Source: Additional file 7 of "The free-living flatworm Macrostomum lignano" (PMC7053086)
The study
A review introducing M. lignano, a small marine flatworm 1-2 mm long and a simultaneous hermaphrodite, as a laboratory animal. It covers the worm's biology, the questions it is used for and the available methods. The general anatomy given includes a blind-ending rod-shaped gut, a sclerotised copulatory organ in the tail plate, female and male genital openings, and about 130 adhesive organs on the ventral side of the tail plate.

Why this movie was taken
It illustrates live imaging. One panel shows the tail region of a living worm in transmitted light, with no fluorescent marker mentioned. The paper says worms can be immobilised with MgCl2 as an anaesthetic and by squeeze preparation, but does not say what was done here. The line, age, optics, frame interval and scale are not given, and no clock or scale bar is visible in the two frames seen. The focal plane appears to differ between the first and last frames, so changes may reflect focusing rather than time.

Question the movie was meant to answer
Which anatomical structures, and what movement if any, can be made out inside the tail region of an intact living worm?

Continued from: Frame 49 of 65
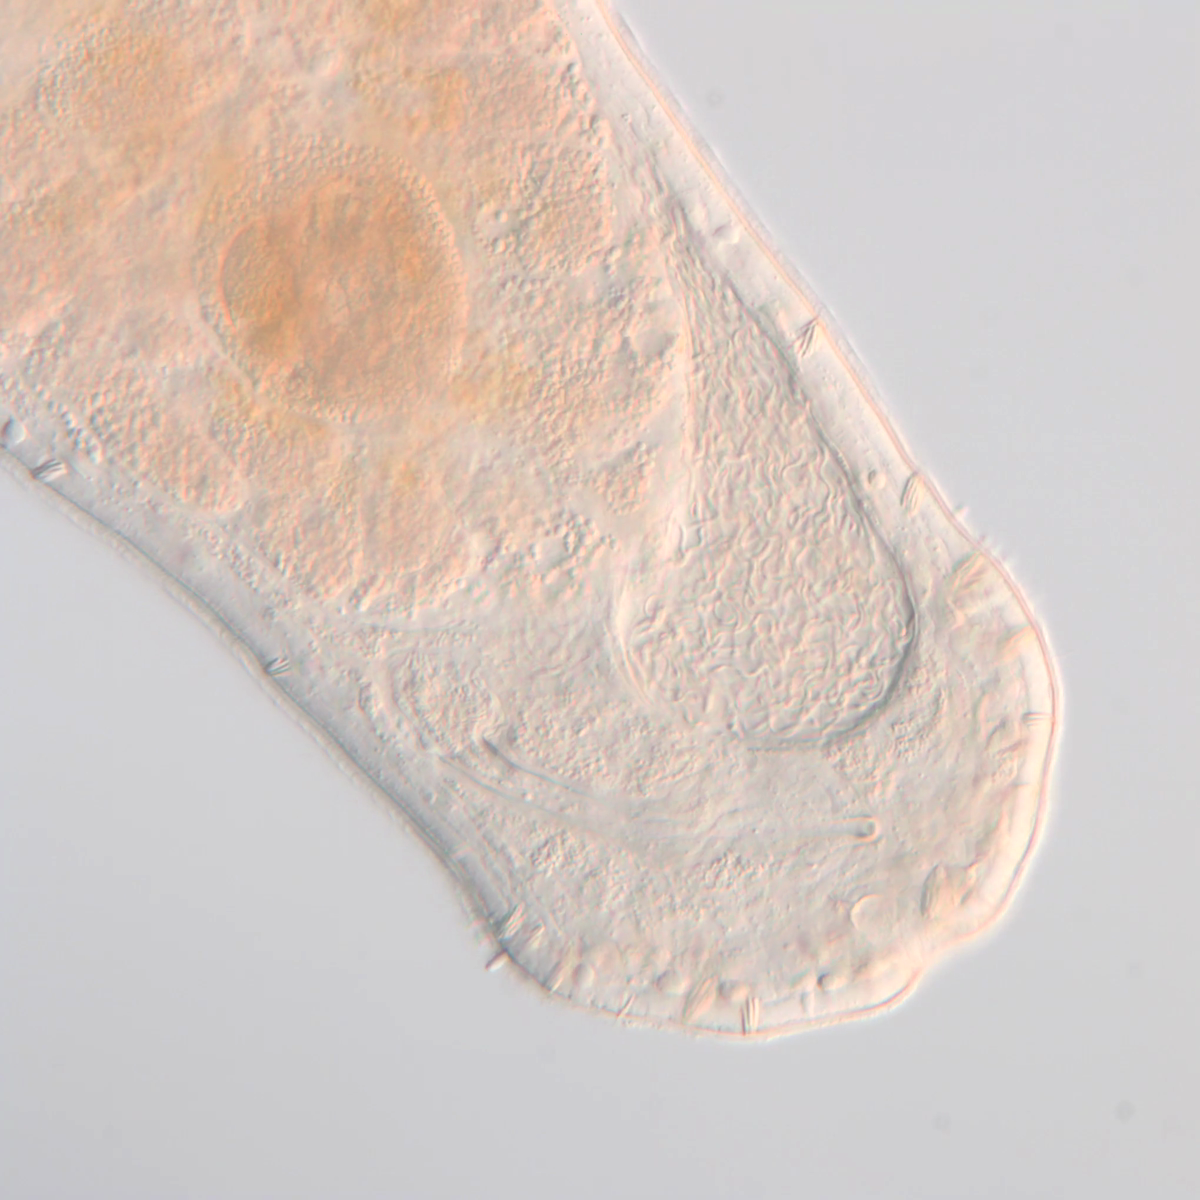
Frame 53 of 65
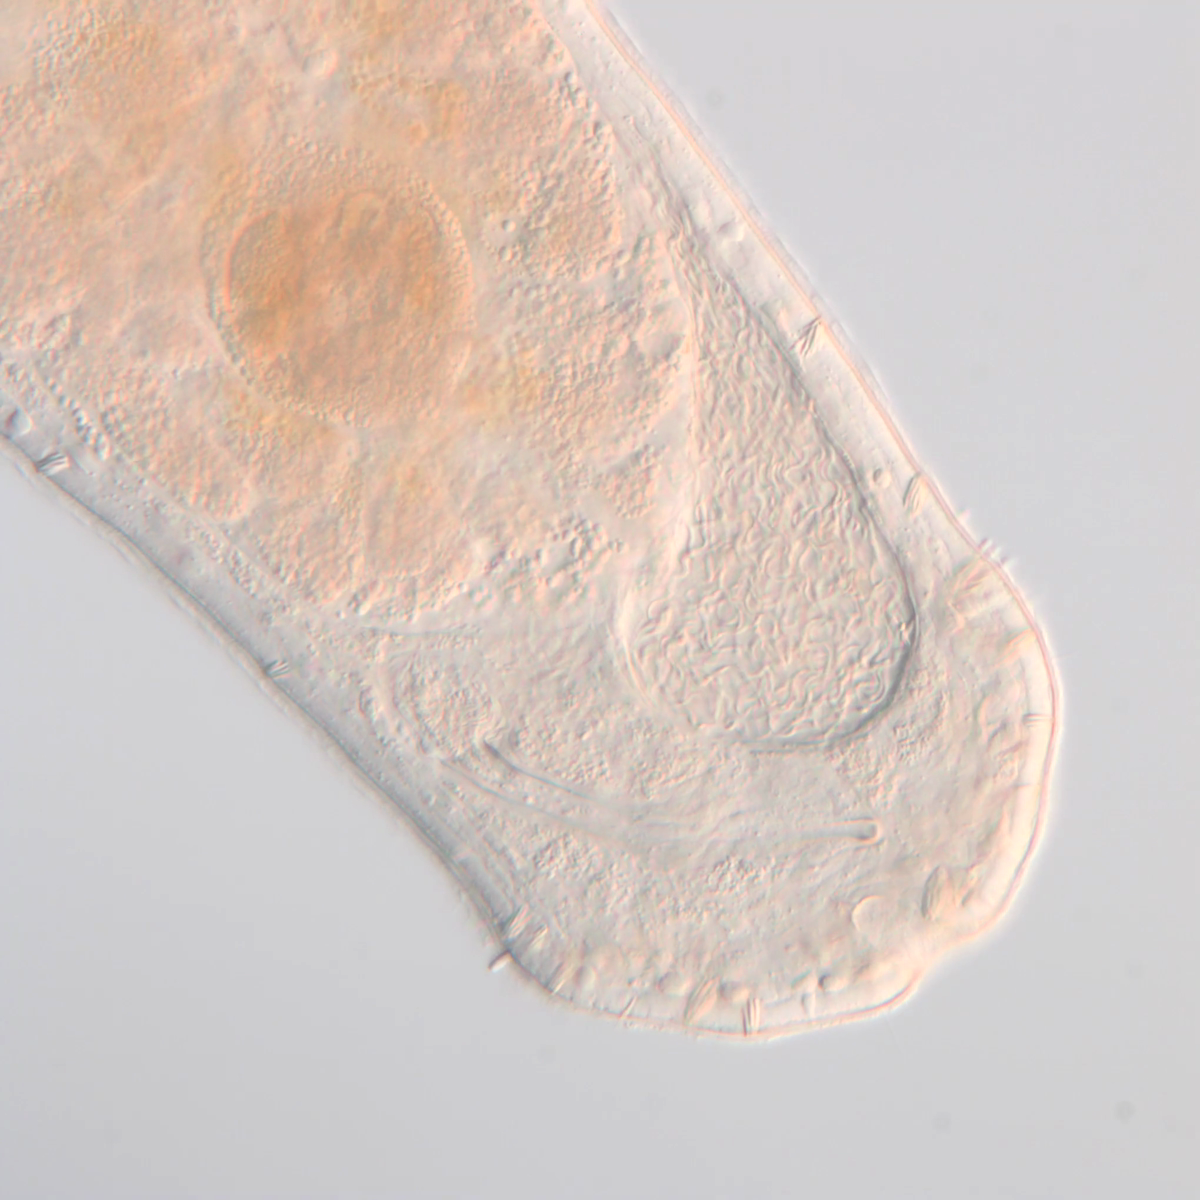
The worm reaches the limit of its second stretch and turns into recoil. At first the flanks draw slightly further in, the tail still edges backward and the dense mass forward. Then all of them reverse: both flanks ease outward, the sperm sac's hind wall moves forward, and the mass and a neighbouring gut droplet slide back toward the tail. The reversal of flanks, gut and tail together fits the whole body wall relaxing, with mount pressure the weaker alternative.

The probable stylet sharpens along more of its length, with a smooth, rounded refractile tip. The tip shifts very slightly backward, with no sign of eversion. The large sperm sac keeps its hind wall while the threads inside show different loops, which another depth through packed sperm would produce; no sperm is seen entering the stylet.

The dense mass turns about 16 degrees as the body reverses, so its rotation is independent of the stretch. Its crisper beaded rim and the curved contour in its core turn together, which marks that contour as part of the rotating contents rather than evidence of a nucleus.

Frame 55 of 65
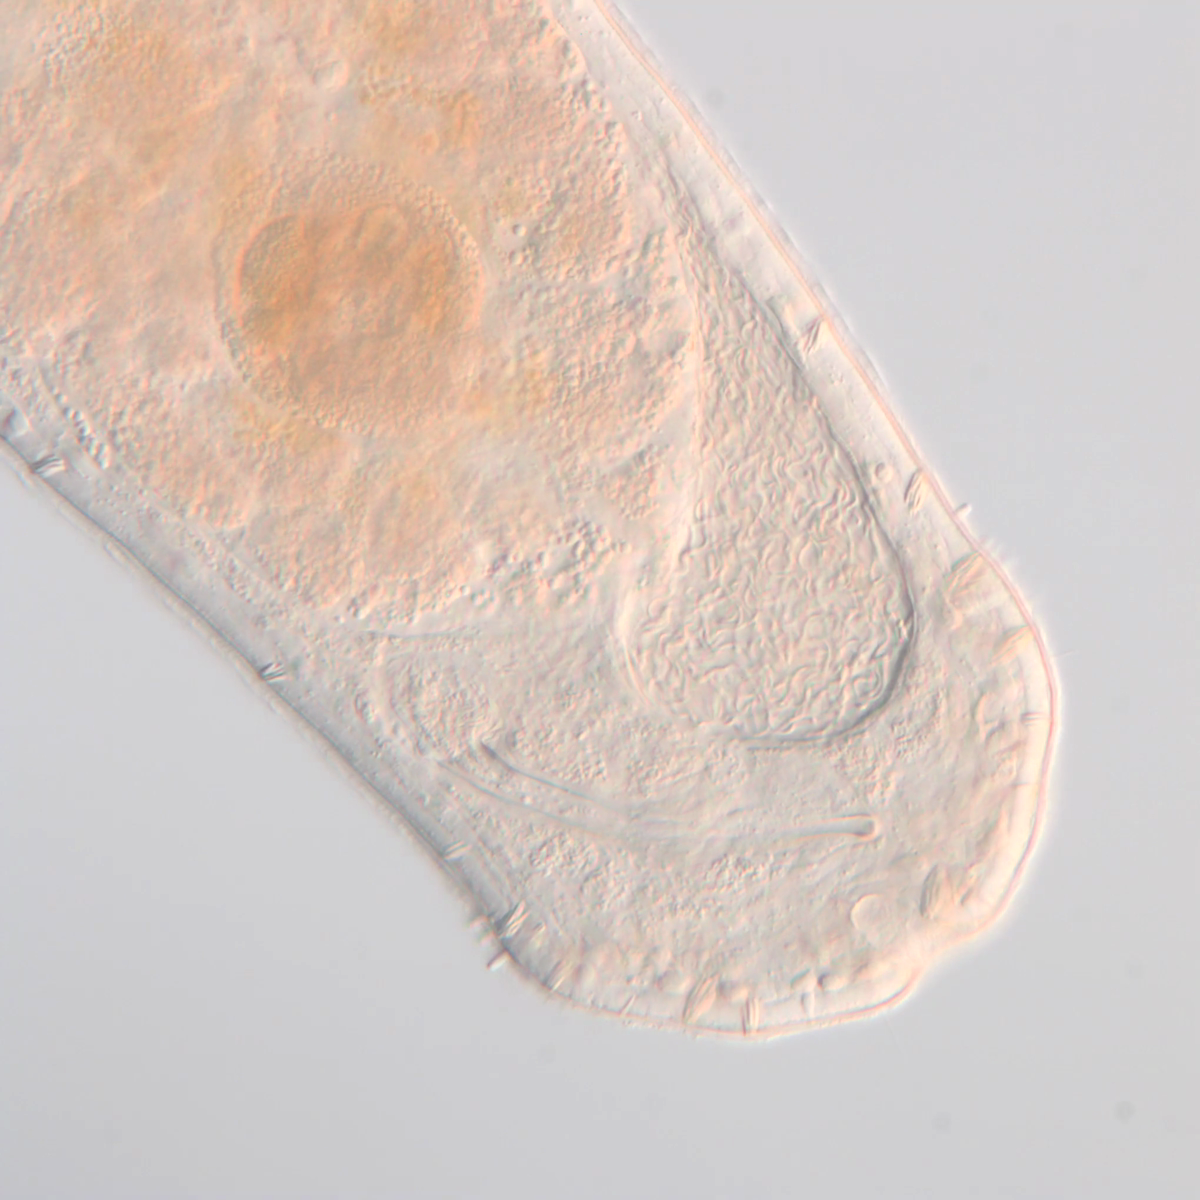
The worm's hind end now relaxes back toward a shorter, wider shape. Both trunk flanks move outward, carrying their rhabdite bundles. The dense mass and its neighbouring gut droplet shift further toward the tail, while the stylet tip and the sperm sac's hind wall move forward. Longitudinal body-wall muscle tightening, or circular muscle letting go, would do this. It repeats the recoil that followed the first stretch, which passive settling under the mount would not readily do.

The stylet's distal part resolves as two parallel walls meeting at a blunt, refractile tip, strengthening the reading of a hollow, sclerotised tube. Its tiny displacement matches the nearby tissue, with no eversion or sperm inside it. Sperm loops change again within an intact wall, which a focus shift could explain.

The dense mass turns another 8 degrees with its beaded rim and arched inner contour. Its steady spin within gut tissue that only slides keeps food in the gut lumen the likeliest reading.

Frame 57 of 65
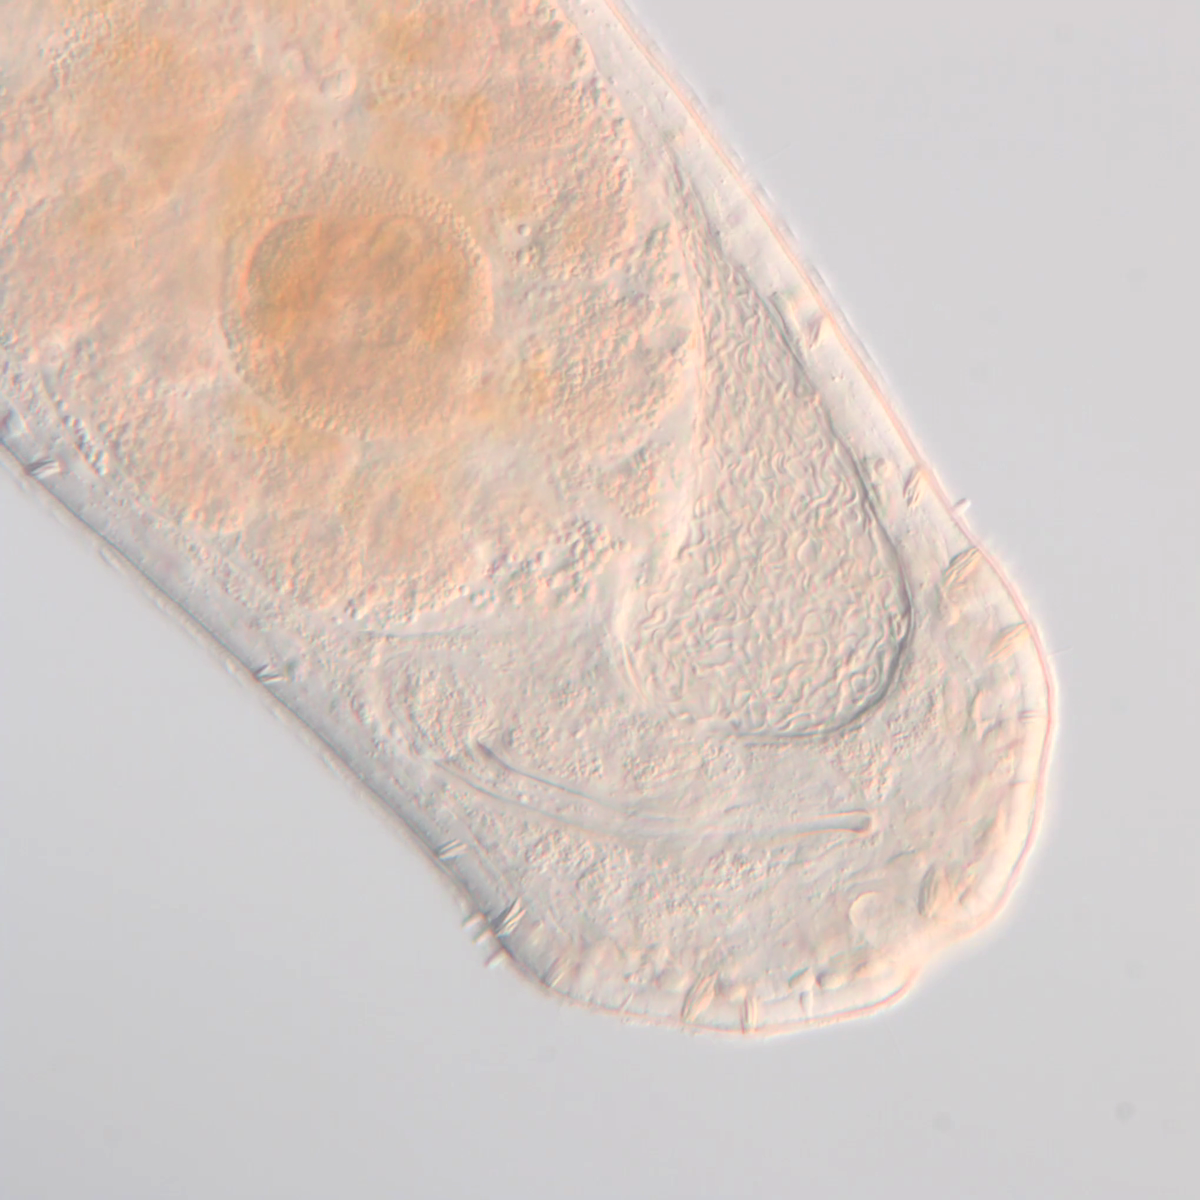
The worm's hind end continues to shorten and widen at about the same pace. Both flanks creep outward with their rhabdites, the stylet tip and the sperm sac's hind wall move forward, and only the gut droplet beside the dense mass slows, as though the trunk's length is recovered first and the tail follows. Body-wall muscle remains the likely cause.

The probable stylet can now be followed along more of its length: two curved walls start wide apart beside the granular chamber and converge to the blunt tip. That funnel-to-tube shape suits a needle that receives sperm and gland secretion at its base. The chamber's granules fit the granule vesicle there. In this species it is joined to the seminal vesicle and then the false seminal vesicle (PMC2717932), which would place the compact tangle and the large sperm sac in that order; no duct into the stylet is visible.

The sac's inner hind border fades while its outer wall stays sharp, which focus explains better than emptying. The dense mass turns another 8 degrees, beaded rim and arched contour together, while the gut around it does not turn.

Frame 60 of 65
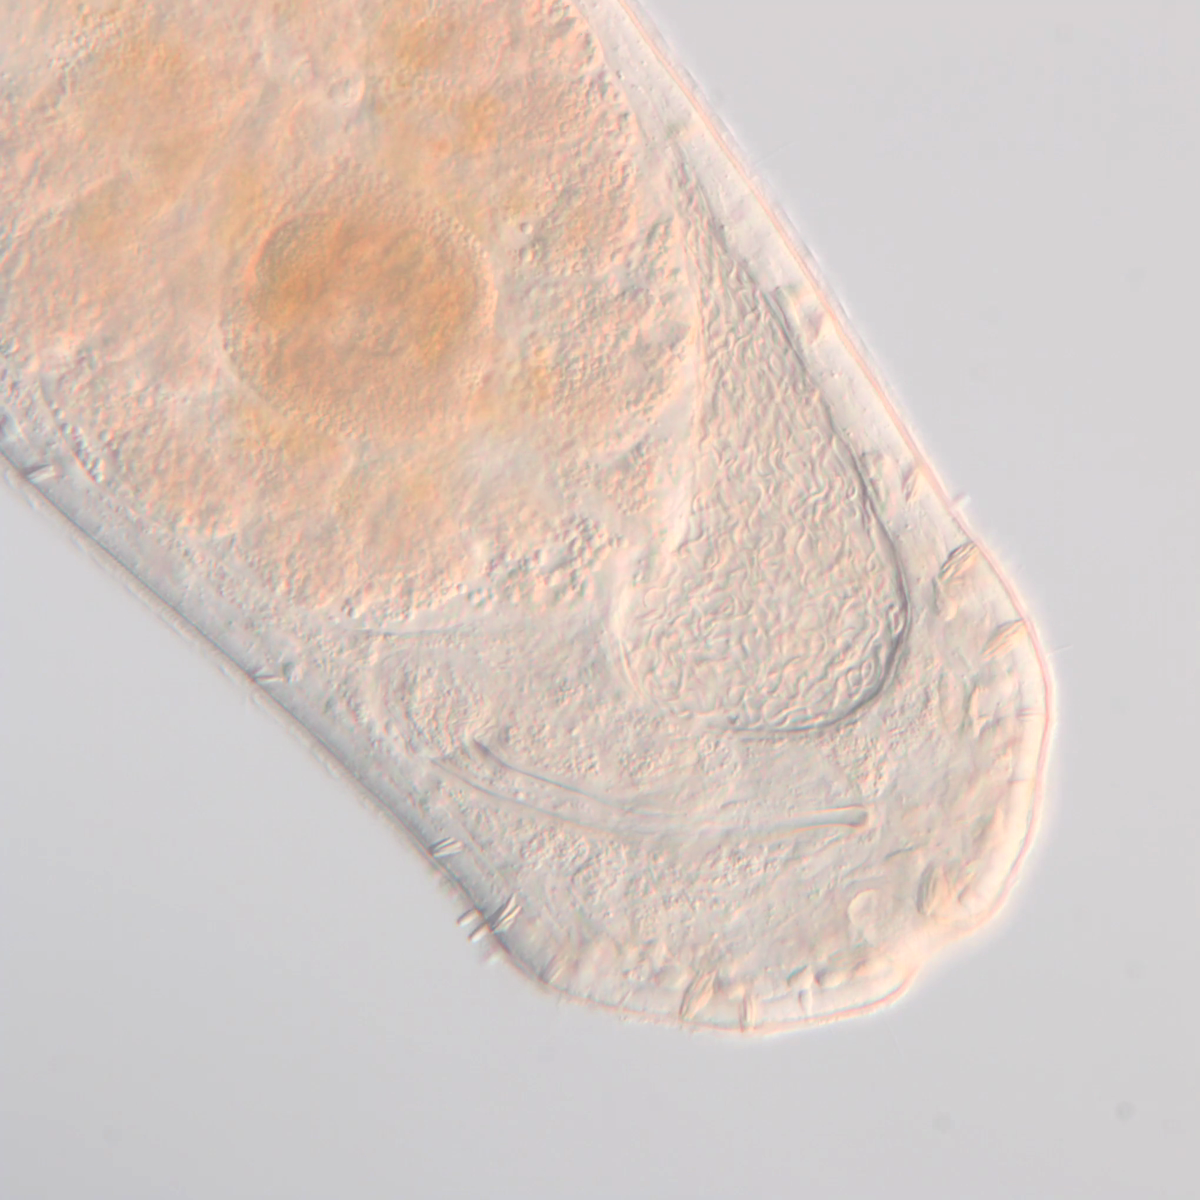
The worm's hind end is still recoiling, now mainly by widening and by the tail drawing forward. The stylet tip, the sperm sac's hind wall and the adhesive papillae all move forward in small steps, and both forward flanks creep outward, carrying the rhabdites, while the gut droplet beside the dense mass holds still. Residual longitudinal muscle tension or elastic return could do this. The stylet moves with the tissue around it, and it is not everted.

At the sac's inner hind side, the sperm stand out again as closely packed curved threads reaching the boundary. Recovery of that border supports a focus change and argues against emptying, though local writhing is not excluded.

The dense mass keeps its beaded rim and turns about 12 degrees. The paler area between its arched contour and a second curve below rotates with the rest, as uneven packing in a food bolus would. An egg in gut tissue would not be expected to spin, so that reading is now weak.

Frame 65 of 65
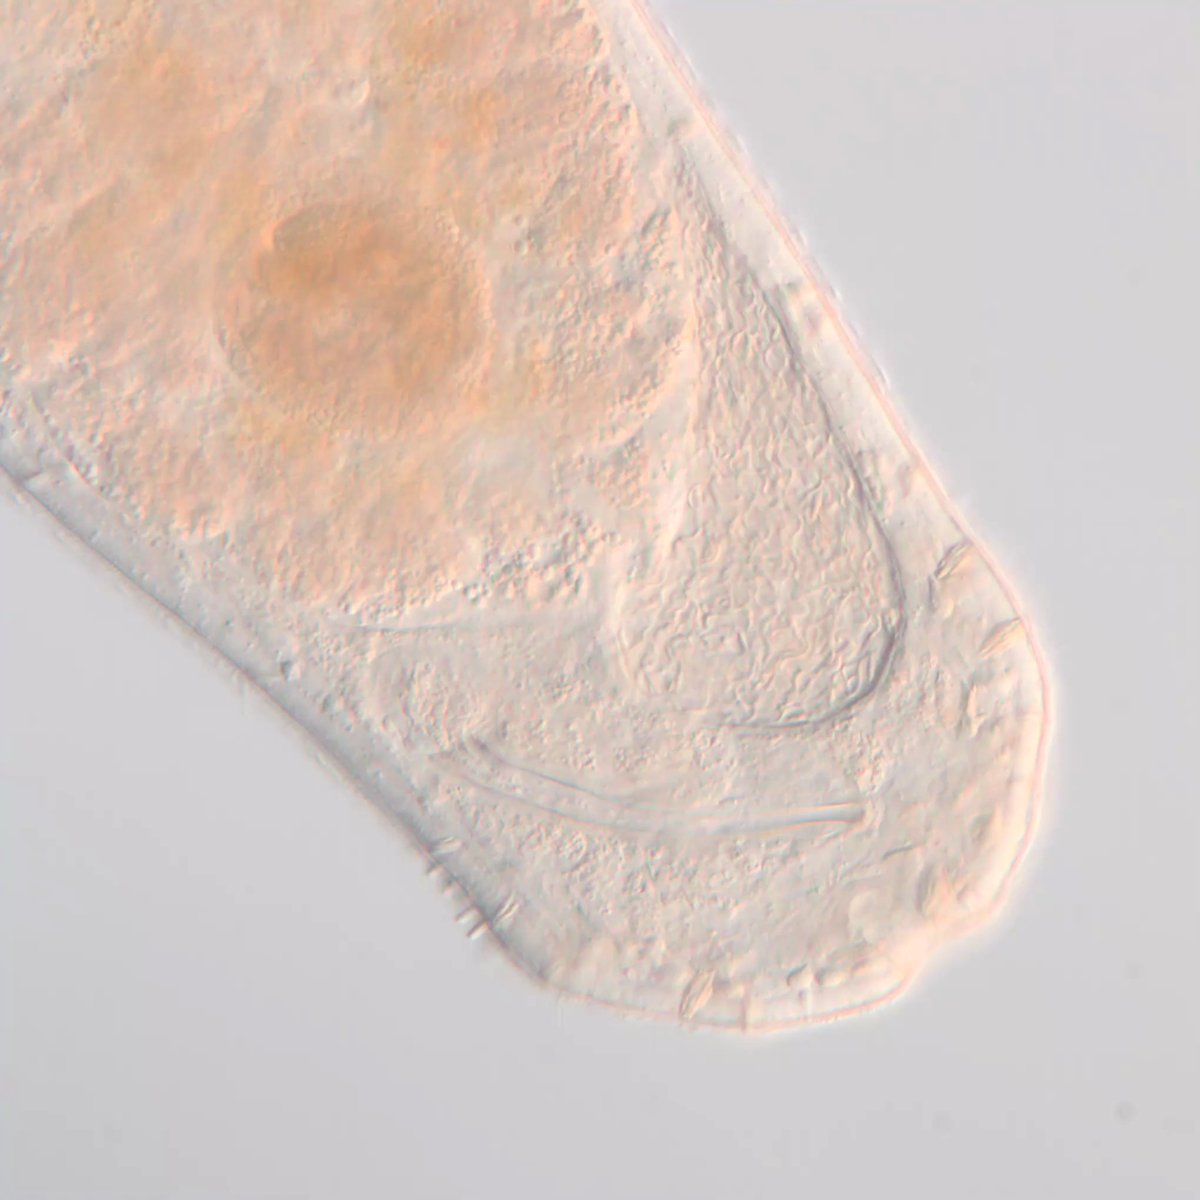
The worm's recoil tails off, leaving the hind end nearly as short and wide as before the second stretch. The tail corners and sac wall still creep forward and the flanks outward, by less with each step. Depth changes too: the rhabdites along the forward flank opposite the sac fade, while the corner behind them shows a row of short pegs, probably adhesive papillae. Discharge would not explain so gradual a loss across separate bundles.

The stylet's distal walls still run in parallel, but its blunt tip loses sharpness while moving only with its surroundings, so nothing suggests eversion or sperm passage. In the sac, the threads become fainter and form different loops, and the inner hind border weakens again while the outer wall stays firm. This fits another level through stored sperm rather than emptying, with slow writhing still possible.

The dense mass blurs but goes on turning, completing about two thirds of a full turn since the movie began. Unlike the body wall, which has stretched and recoiled twice, it never reversed. A food bolus turned by gut cilia is the likeliest cause. No clear sperm transport or copulatory activity is seen.

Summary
The worm's tail combines a holdfast with reproductive machinery: adhesive organs line its rim, while sperm stores and a copulatory needle lie inside. Frame interval is unknown, so times are frame numbers. The focus probably moves inward from near the ventral surface, revealing structures rather than their formation. Adhesive organs appear first (frames 1–14), then rod bundles, probably rhabdites. Sperm-like threads emerge from about frame 14, and by frames 38–49 a smooth wall encloses the larger group. The stylet's tip and base appear by frame 44, and by frame 49 it reads as a tapering, curved tube arising beside a granule-filled chamber.

Two real movements run through the focus change. A dense, pigmented mass in the gut turns steadily in one direction, about 4° per frame and roughly two thirds of a turn in all, while the gut tissue around it does not rotate. Food spun by cilia of the gut lining is the likeliest cause. Separately, the hind end twice lengthens and narrows within a few frames (24–28 and 46–51), then recoils slowly. The second stretch narrows the forward trunk by about a tenth, and sperm and stylet are carried along passively. Neither ejaculation nor egg laying is visible.

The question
The movie answers it well for structure. Adhesive papillae are clear at the tail corners from frame 14, and rhabdite bundles along rim and flanks. Packed sperm-like threads are clear in frames 24–65, in a walled sac from about frame 38. The probable stylet is clearest in frames 49–65. The genital openings are not confirmed; a midline ring in frame 1 may be the male one.

Movement is also visible. The rotating mass and the two stretch-and-recoil cycles are measurable and cannot be made by focusing alone. Their motors, gut cilia and body-wall muscle, are inferred. Individual sperm loops persist over several frames, so vigorous swimming is unlikely, but slow writhing cannot be judged. Ciliary beating, sperm transport and stylet eversion are not shown.

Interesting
1. The pigmented mass spins as one body, beaded rim included, and keeps its pace through both body stretches (clearest in frames 35–65). A ciliated gut would mix food this way. I am confident of the rotation, less so of its cause or of what the beads are; an egg would hardly turn inside fixed tissue. High-speed imaging of the gut lining, or feeding labelled diatoms, would test it.

2. The stretches look rhythmic: the turning points from stretch to recoil fall at frames 28 and 51, with a faint earlier one near frame 4. Repetition and reversal argue against passive settling and for slow body-wall contractions, though changing mount pressure is not excluded. Fixed-focus imaging with and without anaesthetic would decide.

3. A large sperm sac, a compact tangle in a layered wall and a granule chamber lie in sequence toward the stylet base, and a thread bridges the first two (frames 24–36). This matches the false seminal vesicle, seminal vesicle and granule vesicle known in this species (PMC2717932), so the sperm are probably the worm's own. My confidence is moderate, because a female store of received sperm could lie nearby; mating with a GFP-sperm donor would distinguish them.

